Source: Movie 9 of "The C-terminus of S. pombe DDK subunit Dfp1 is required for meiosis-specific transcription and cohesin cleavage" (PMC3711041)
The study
The authors ask what the C-terminus of Dfp1, the regulatory subunit of the DDK kinase (Hsk1/Dfp1), does in meiosis of Schizosaccharomyces pombe. They compare the truncation mutant dfp1-r35 with wild type and with other meiotic mutants.

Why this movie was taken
To follow the meiotic cohesin Rec8 in living diploid cells. rec12Δ cells lack the nuclease that makes programmed DNA double-strand breaks and serve as a comparison strain. Opposite mating types were mixed in sporulation medium and placed on an agarose pad; meiosis is asynchronous, so cells in the field may be at different stages. Single panel: green is Rec8-GFP, merged with transmitted light. Printed clock about 0:10 to 4:21 (h:min), about 10 min per frame. Scale bar 10 µm.

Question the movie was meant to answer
Where is Rec8-GFP in the cell during meiosis, and how do its distribution and brightness change over time?

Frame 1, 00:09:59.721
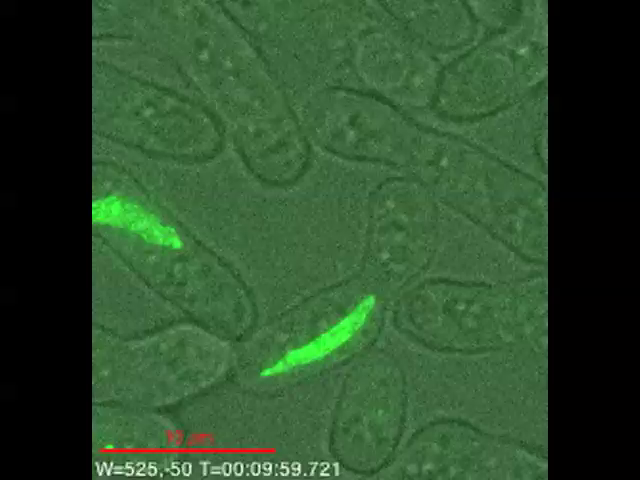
Two of these diploid fission yeast cells are in meiotic prophase, at the horsetail stage, with Rec8 loaded throughout their chromatin. Rec8 is the meiotic kleisin of cohesin, the ring complex that holds sister chromatids together. From other work, it is made as cells enter meiosis, loads around premeiotic S phase, and supports the chromosome axes on which recombination occurs. Separase cleaves arm Rec8 at anaphase I, while Sgo1-PP2A protects the centromeric pool until meiosis II. GFP brightness and position therefore report how much cohesin remains and where.

In the complete cell, Rec8-GFP fills a curved nucleus about 8 µm long that tapers at both ends and spans much of the cell; the other, cut off by the field edge, is broader and more mottled. This stretching fits dynein pulling the spindle pole body, with its clustered telomeres, back and forth along microtubules, although one frame cannot show movement. The neighbouring cells lack clear signal, so they are probably not in meiosis or already past Rec8 loss, as expected in an asynchronous culture.

If this is rec12Δ, as file order suggests, the movie tests whether Rec8 loading, loss and centromeric retention proceed without programmed breaks. Strong chromatin loading here already suggests that breaks are not needed for that step.

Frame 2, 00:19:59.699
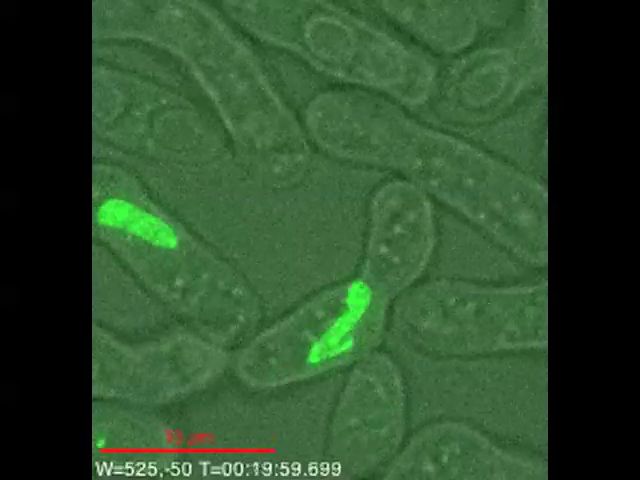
Both nuclei are still in horsetail prophase with Rec8 along their chromatin, and they have been reshaped as expected if their chromosomes are being pulled about. In the fully visible nucleus, the tapered crescent has shortened from about 8 to 5.5 µm, withdrawn from the far cell end and gained a side arm folded back from one tip. Dynein probably pulls the telomere cluster through the spindle pole body; the fold could be chromatin trailing from a leading point or buckling at a reversal. From other work, the leading edge of a horsetail nucleus travels at about 6 µm per minute (PMC4831013), so it can cross the cell several times between frames and this sampling cannot give direction or speed. The second nucleus is more compact and clear of the field edge.

Rec8 shows no obvious loss, but near-saturated signal could hide modest changes. The complete cell now looks like a bent zygote continuous with its rounded neighbour, so the nucleus occupied mainly one arm. Ring-like, probable spores in unlabelled neighbours support their being past Rec8 loss.

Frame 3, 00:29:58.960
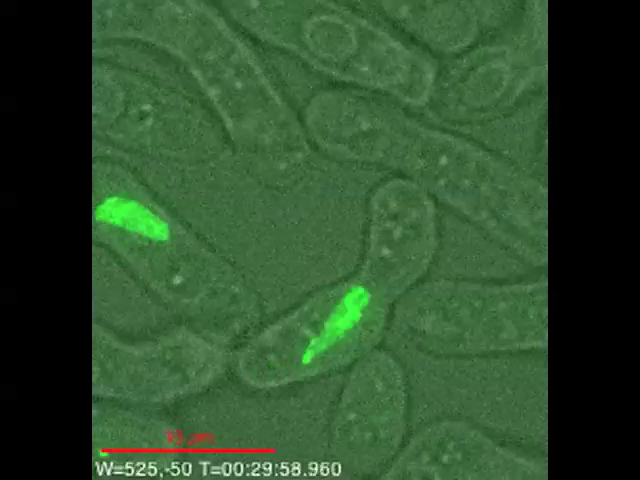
Both nuclei remain in horsetail prophase with Rec8 along their chromatin, while their shapes continue to change. In the bent zygote, the folded side arm is gone and the nucleus is now a straight teardrop, broad near the neck and narrowing toward the far end of the same arm. Its length is still about 5.5 µm, and its ends have barely shifted. The arm was therefore probably chromatin temporarily bent by pulling and since drawn back into line, though rotation or a change of focus could also hide it. The narrow tip may mark the telomere cluster at the spindle pole body, but without a pole marker it could equally be trailing chromatin. The second nucleus is slightly shorter and blunter.

Neither nucleus shows clear dimming or collapse to centromeric dots, so there is no sign of arm cohesin cleavage. This fits horsetail prophase, which from other work lasts about two hours (PMC4359684). If this is rec12Δ, vigorous reshaping does not require programmed breaks.

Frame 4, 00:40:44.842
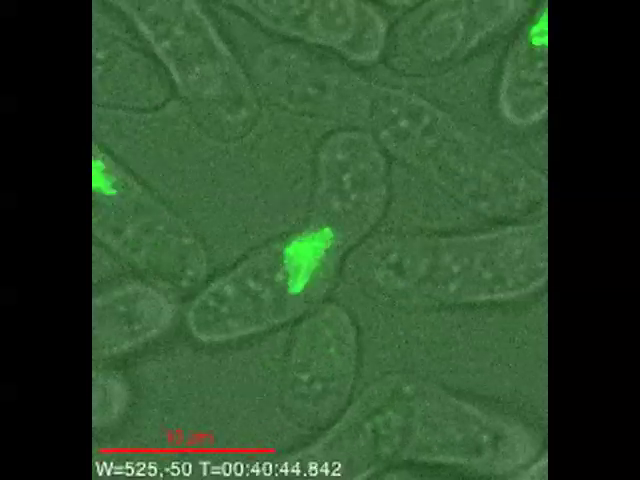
Rec8-loaded chromatin in the bent zygote is still being repositioned in horsetail prophase. Measured against its own cell outline, because the whole field has shifted, the nucleus has moved toward the neck: its far end withdrew by about 2.5 µm while its neck-side tip advanced only about 1 µm. It has therefore shortened to roughly 4.3 µm and broadened into a wedge, with a blunt projection into the neck. Probably dynein has drawn the telomere-clustered pole that way and the trailing chromatin has caught up, or the nucleus is relaxing near a reversal; the 10-minute gap cannot separate these.

The second nucleus looks smaller only because the field edge now cuts it; its inner end has hardly moved within its cell. A third Rec8-positive cell has come into view by the same shift, so it is not evidence of new Rec8 expression.

Rec8 remains bright and chromatin-wide, with no centromeric dots or division, so anaphase I cleavage has not visibly begun. The compact shape alone does not mark the end of the horsetail stage.

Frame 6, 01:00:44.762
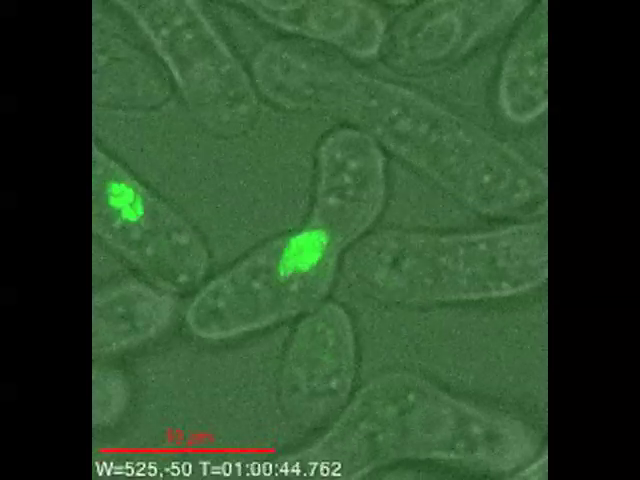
Horsetail movement is still vigorous in the second cell, while the bent zygote's nucleus has nearly settled beside the neck. In the second cell, Rec8-loaded chromatin first drew out into a thin strand with a gap, its inner tip leading toward the visible cell end. The whole mass then followed into view as a lobed body about 3 µm long. This sequence suggests a pulled front with chromatin catching up, probably dynein acting through the telomere-clustered pole.

In the bent zygote, the wedge rounded into an oval about 3.7 µm long that barely moved over 20 minutes. It may be leaving horsetail stage as oscillations stop before meiosis I, but sampling near successive reversals could look the same. The second nucleus's lobes could be condensing chromosomes or merely folded chromatin.

The third cell's Rec8 signal disappeared although its outline stayed put; its nucleus probably moved beyond the field or out of focus, so this is not evidence of cleavage. Both visible nuclei keep bright, chromatin-wide Rec8, with no centromeric dots.

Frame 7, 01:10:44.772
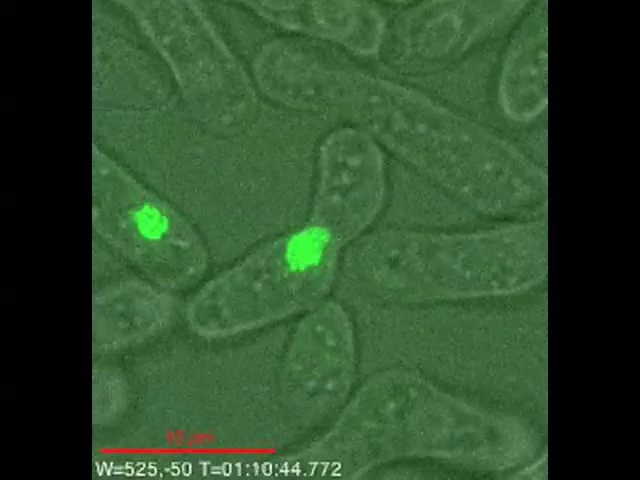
The bent zygote's nucleus is probably leaving the horsetail stage, while the second cell is still moving its Rec8-loaded chromatin. In the zygote, the far tip drew in by about half a micrometre while the neck-side edge held still, shortening the oval from about 3.7 to 3.2 µm. Having stayed beside the neck for about 30 minutes and become steadily rounder, this nucleus now fits fading dynein pulling better than repeated sampling near reversals.

The second nucleus moved nearly 2 µm toward the visible cell end and became more compact. Its deep clefts largely closed, which favours folded chromatin over individually condensed chromosomes as the source of its earlier lobes. A small point on its rear side could be trailing chromatin or the pole starting to pull back.

Both nuclei keep bright, chromatin-wide Rec8, so this rounding precedes any visible cohesin loss; compaction could also hide modest loss by concentrating the signal.

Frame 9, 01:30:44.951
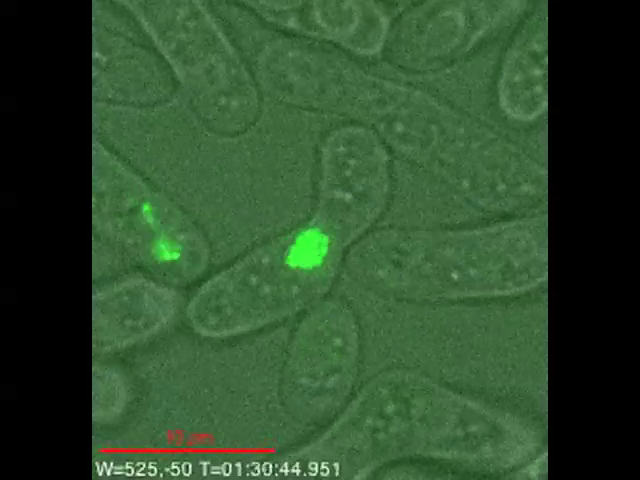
The second cell is either starting meiosis I segregation, with Rec8 being lost, or making another strong horsetail stretch. Its chromatin first drew into a wedge with a rear point, then within about 10 minutes became a larger mass near the cell end and a small rear focus roughly 2.5 µm apart, joined by a faint strand along the cell axis. Rec8 is now clearly dimmer and uneven, with bright patches standing out, as expected if separase is cleaving arm cohesin. If this is rec12Δ, chromosomes without crossovers could segregate unequally, which would fit the lopsided masses.

However, this nucleus stretched into a gapped strand earlier and regathered, and thinning or defocus also lowers signal. Lasting separation and dimming would support anaphase I; reunion into a bright mass would support horsetail movement.

The zygote's nucleus changed outline slightly but stayed beside the neck, bright and rounded. This supports waning movement without visible cohesin loss.

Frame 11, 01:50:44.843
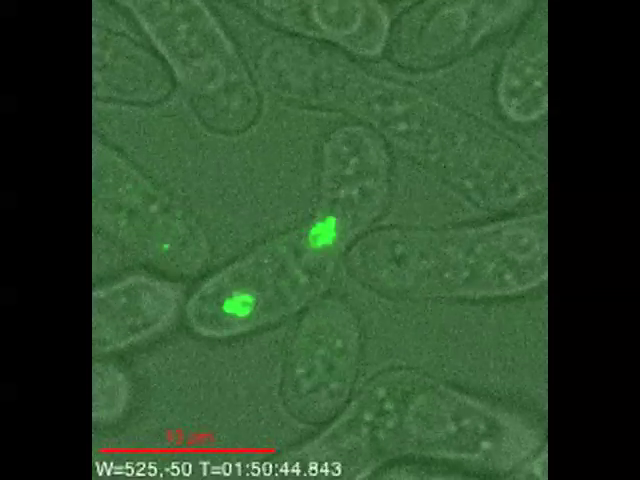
The bent zygote has gone through chromosome separation, most simply anaphase I, so the rounding beside the neck was indeed its exit from horsetail stage. Rec8-loaded chromatin first split into a rounded mass and a smaller one with a strand trailing back toward it; within 10 minutes this became two compact masses of similar size about 6 µm apart, without a visible bridge. One mass travelled much farther, toward the far cell end, probably as the spindle elongated.

Both masses keep much brighter, more extensive Rec8 than expected for centromeric dots alone, so arm cleavage is probably incomplete or lagging, although saturation hides partial loss. If this is rec12Δ, lack of crossovers could let homologues part without complete arm cohesin removal.

The second cell did not regather a bright mass: two faint foci about 3.6 µm apart gave way to one visible dot. This favours anaphase I with Rec8 loss over horsetail stretching; the dot may be residual centromeric Rec8, though defocus could contribute.

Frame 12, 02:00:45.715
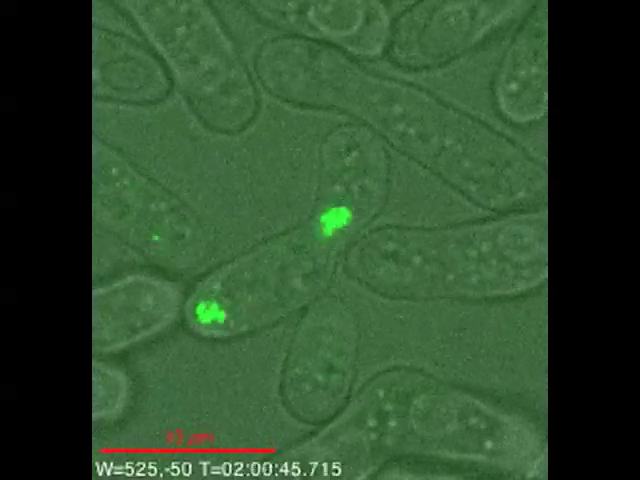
Chromosome separation in the bent zygote continues as its spindle probably elongates, driving the two Rec8-loaded sets from about 6.3 to 9 µm apart. The far set moved roughly 1.7 µm, almost to its cell end, while the neck set moved about 1 µm the opposite way, into the neck. This two-way movement, with no visible bridge, supports anaphase B. From other work, elongation can cover this distance within minutes, so it may have slowed or paused between frames.

Rec8 remains extensive in both sets about 20 minutes after they first split. The far set looks more clumped, perhaps from patchy cohesin loss or condensed chromosomes, but saturation hides moderate loss. If this is rec12Δ, homologues without crossovers may have parted before separase cleaved most arm cohesin.

The second cell keeps one small dot and no bright mass even though outlines are sharper, weakening defocus as the explanation and favouring residual centromeric Rec8.

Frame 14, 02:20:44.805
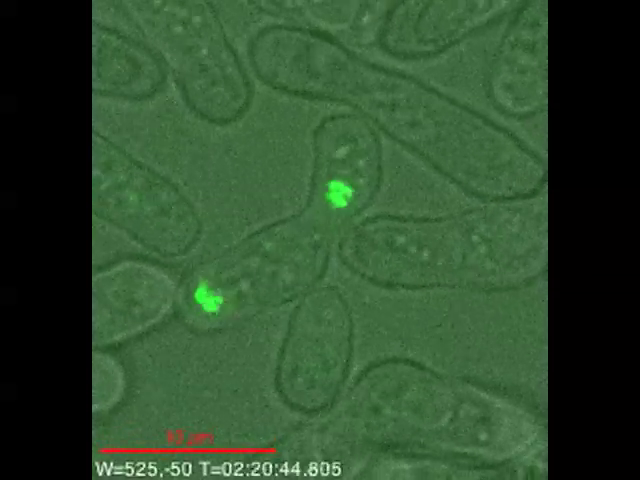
Spindle elongation in the bent zygote has probably finished, leaving one Rec8-loaded chromosome set in each arm. Separation rose from about 9 to 10 µm in the first 10 minutes, mainly because the neck set moved into the second arm, then eased back to about 9.5 µm. A stable spacing like this is expected once the spindle stops pushing, though no spindle marker confirms that.

Both sets stay lobed and bright about 40 minutes after they first split; the far one has reshaped into a kinked band and the neck one is more rounded, with dark clefts. Their combined visible signal fell by only about 15% in 20 minutes, although saturation hides partial loss. From other work, wild-type Rec8 shrinks to one focus per nucleus within about 15 minutes of meiosis I (PMC8061692), so retention here is unusually long. Separase may not yet be active, or this Rec8 may resist it; the movie cannot tell which.

The second cell's dot became a short streak, then disappeared, leaving only faint, diffuse signal. This could be loss of centromeric Rec8 at meiosis II, but a simultaneous focus change makes one frame insufficient.

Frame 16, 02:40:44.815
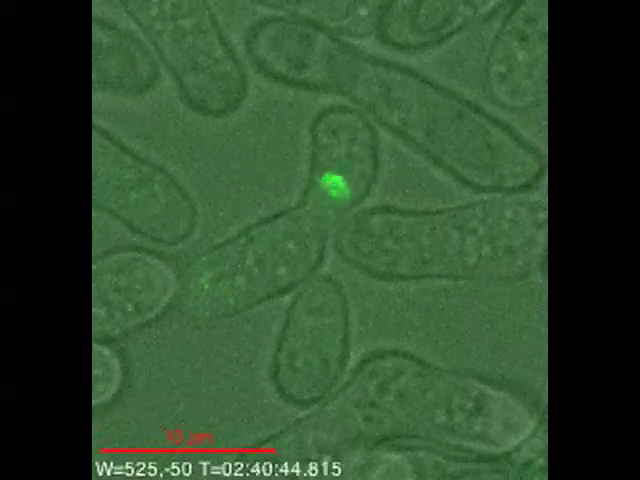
The bent zygote now appears to be losing Rec8, one chromosome set at a time. The far set first changed from a bright kinked band into a smoother, rounder and dimmer mass, then within 10 minutes fell almost to background, leaving one or two tiny dots. The neck set was still a bright bent band when the far set began to fade, and is now dimmer and uneven but still extensive. Such abrupt loss, beginning about 50 minutes after the split, fits late separase action better than lasting resistance of Rec8 to it. Separase may have acted at different times in the two nuclei, which is plausible because fission yeast divides within intact nuclear envelopes, but nothing here reports its activity.

The dots could be protected centromeric Rec8. Neither set has visibly divided again, and their spacing stays near 9.3 µm, so meiosis II is not shown. The far cell end has also blurred, so defocus may contribute.

The second cell's dot has not returned, which favours true Rec8 loss there.

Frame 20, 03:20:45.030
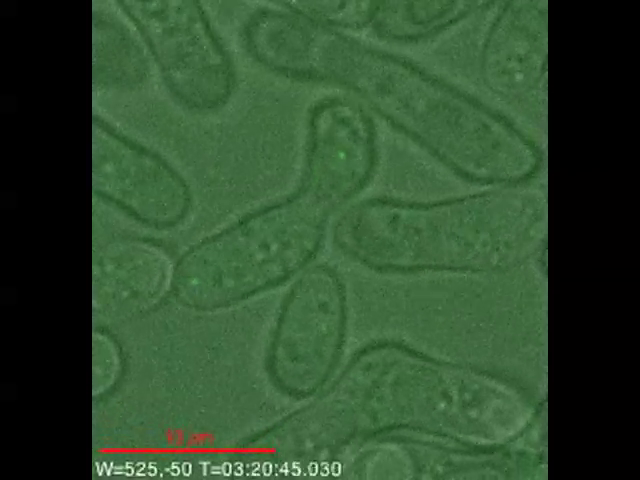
The bent zygote has now lost nearly all visible arm cohesin from both chromosome sets, leaving one small Rec8 dot in each arm. The neck set dropped from an extensive bright mass to a dot within 10 minutes, roughly one frame after the far set's loss, so each loss was fast. Separase cleavage explains that better than gradual bleaching, and the now-sharp far cell end argues against defocus. The dots have lasted 30 minutes or more, consistent with Sgo1-PP2A protecting clustered centromeric Rec8. They drifted slightly apart, from about 10 to 11 µm, and the neck dot first appeared at the outer side of its former mass, as expected for centromeres facing a pole.

The split I called anaphase I therefore probably preceded separase activation. If this is rec12Δ, homologues without crossovers could separate early while the spindle checkpoint delays cleavage, though no checkpoint marker tests this. Each dot remains single and no spores are visible, so meiosis II is not evident.

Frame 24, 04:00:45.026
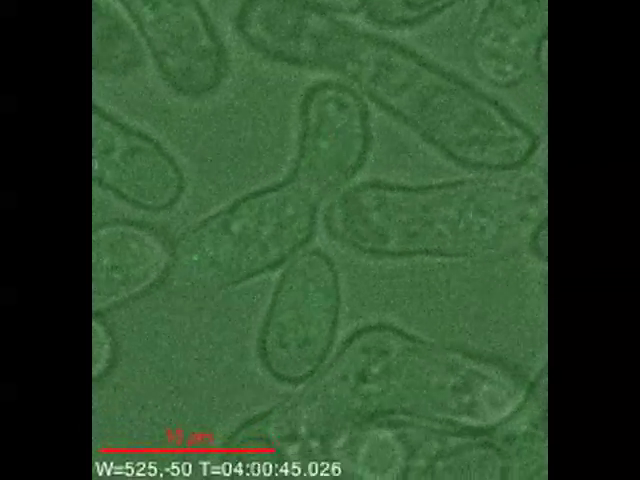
The bent zygote may be entering the second step of Rec8 removal, losing centromeric cohesin that survived arm cleavage, but so far mainly in the neck set. The neck-side Rec8 dot held its brightness for about 10 minutes, dropped to roughly a third in the next frame and was barely distinguishable by 3:50; a faint spot, about half as bright as before, is detectable again now. The far dot persisted throughout and is only slightly fainter. From other work, Rec8's single focus per nucleus disappears about 35 minutes after meiosis I, just before meiosis II (PMC8061692), once Sgo1-PP2A protection has ended. Some 50 minutes between arm loss and dimming in the neck set is of that order, and the different timing again suggests that the two nuclei act independently.

The dots drew slightly closer, from about 11 to 10 µm, so renewed separation of the two sets did not cause the fading. Focus is shifting, as the blurred far cell end shows, and the neck spot's partial return suggests that focus contributes; bleaching could too. Neither set visibly divides and no spores appear, so meiosis II remains an inference.

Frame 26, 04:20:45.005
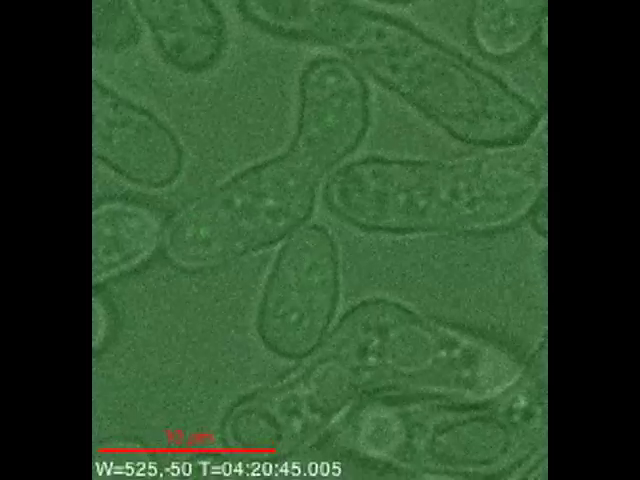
The bent zygote ends the movie with little Rec8: a weak centromere-sized remnant in the far arm and a faint trace in the neck-side arm. Ten minutes earlier the far remnant was still one compact dot, although its cell end was then badly blurred. It has since moved roughly half a micrometre inward and become a broader, slightly uneven patch, with about two-thirds of the peak brightness it had at 3:20. Its Rec8 has therefore lasted about 100 minutes after arm loss, much longer than the neck set's clear dot. The patch could be centromeres loosening or separating early in meiosis II, but focus could also alter its shape, and no second division is visible.

The neck trace lies almost where it was at 4:00 and has not regained its earlier brightness now that focus is better, so real loss explains it better than defocus, though bleaching may contribute.

Round, probable spores stand out again in unlabelled neighbours as focus improves; they are not newly formed. The zygote itself shows no clear spores. If this is rec12Δ, Rec8 loading, delayed arm loss and temporary centromeric retention all occurred without programmed breaks.

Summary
Rec8 cohesin holds sister chromatids together through meiosis and is removed in steps. From 0:10 to about 1:00, the bent zygote carried bright, chromatin-wide Rec8 while its nucleus changed from an 8 µm crescent to compact shapes, fitting dynein-driven horsetail movement. It then settled beside the neck and rounded. Around 1:40 its chromatin split, and the two sets moved from about 6 µm apart at 1:50 to 10 µm by 2:10, probably by spindle elongation. Both sets kept extensive Rec8 until the far set lost most of it at 2:30–2:40 and the neck set about 10 minutes later, probably by separase cleavage. One dot remained in each arm, probably centromeric Rec8 protected by Sgo1-PP2A. The neck dot faded by about 3:50 to a faint trace; the far dot stayed compact to 4:10 and was a weak, broader patch at 4:20. The second cell dimmed as its chromatin separated near 1:30, kept one dot from 1:50, and lost it by 2:20. No meiosis II division or spores were seen in the zygote.

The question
Partly answered. Rec8-GFP lies along the chromatin during horsetail movement (0:10, 0:40), stays extensive on two separated sets (1:50), drops sharply in one set before the other (2:40), persists as one dot per arm (3:20), and is weak but not gone at 4:20. Loss is therefore stepwise. Saturation hides partial early loss, and bleaching or focus may contribute to the late fading. Without chromatin, centromere or spindle markers, centromeric identity and meiotic stage are inferred. Only one zygote was followed throughout. If this is rec12Δ, loading and temporary retention do not need programmed breaks. In the companion wild-type movie, the two sets were about 7 µm apart when first seen and had already dimmed to about 40% of the pre-split signal, becoming dots by the next frame; here they kept about 85% when 6 µm apart. The dfp1-r35 movie also shows early dimming. These are single-cell comparisons, so they suggest a genotype difference but do not establish it.

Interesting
1. The zygote's chromosome sets separated 50–70 minutes before most Rec8 disappeared, against about 15 minutes for arm loss in published wild type (PMC8061692). Homologues lacking crossovers may part before separase activation, perhaps under checkpoint delay. The order is clear; the cause is uncertain, because the second cell in the same field did not show the delay, and unbound nuclear Rec8 is an alternative. Test with tubulin, securin and homologue-specific lacO markers, with and without Mad2.

2. The two sets lost extensive Rec8 about 10 minutes apart in shared cytoplasm, whereas both sets faded together in the wild-type and dfp1-r35 movies. The far set lost arm Rec8 first yet kept its dot longer. Separase or its regulators may act locally within each nuclear compartment. I am fairly sure of the asynchrony, less of the cause. Test with z-stacks, a nuclear envelope marker and a separase sensor in many zygotes.

3. The second cell dimmed during separation, like wild type and unlike the zygote, and its masses looked lopsided. Achiasmate cells may vary in cleavage timing and segregate unequally. Confidence is low because the cell was partly out of view and focus changed. Test by tracking histone, centromere markers and Rec8 together, comparing wild type with rec12Δ.

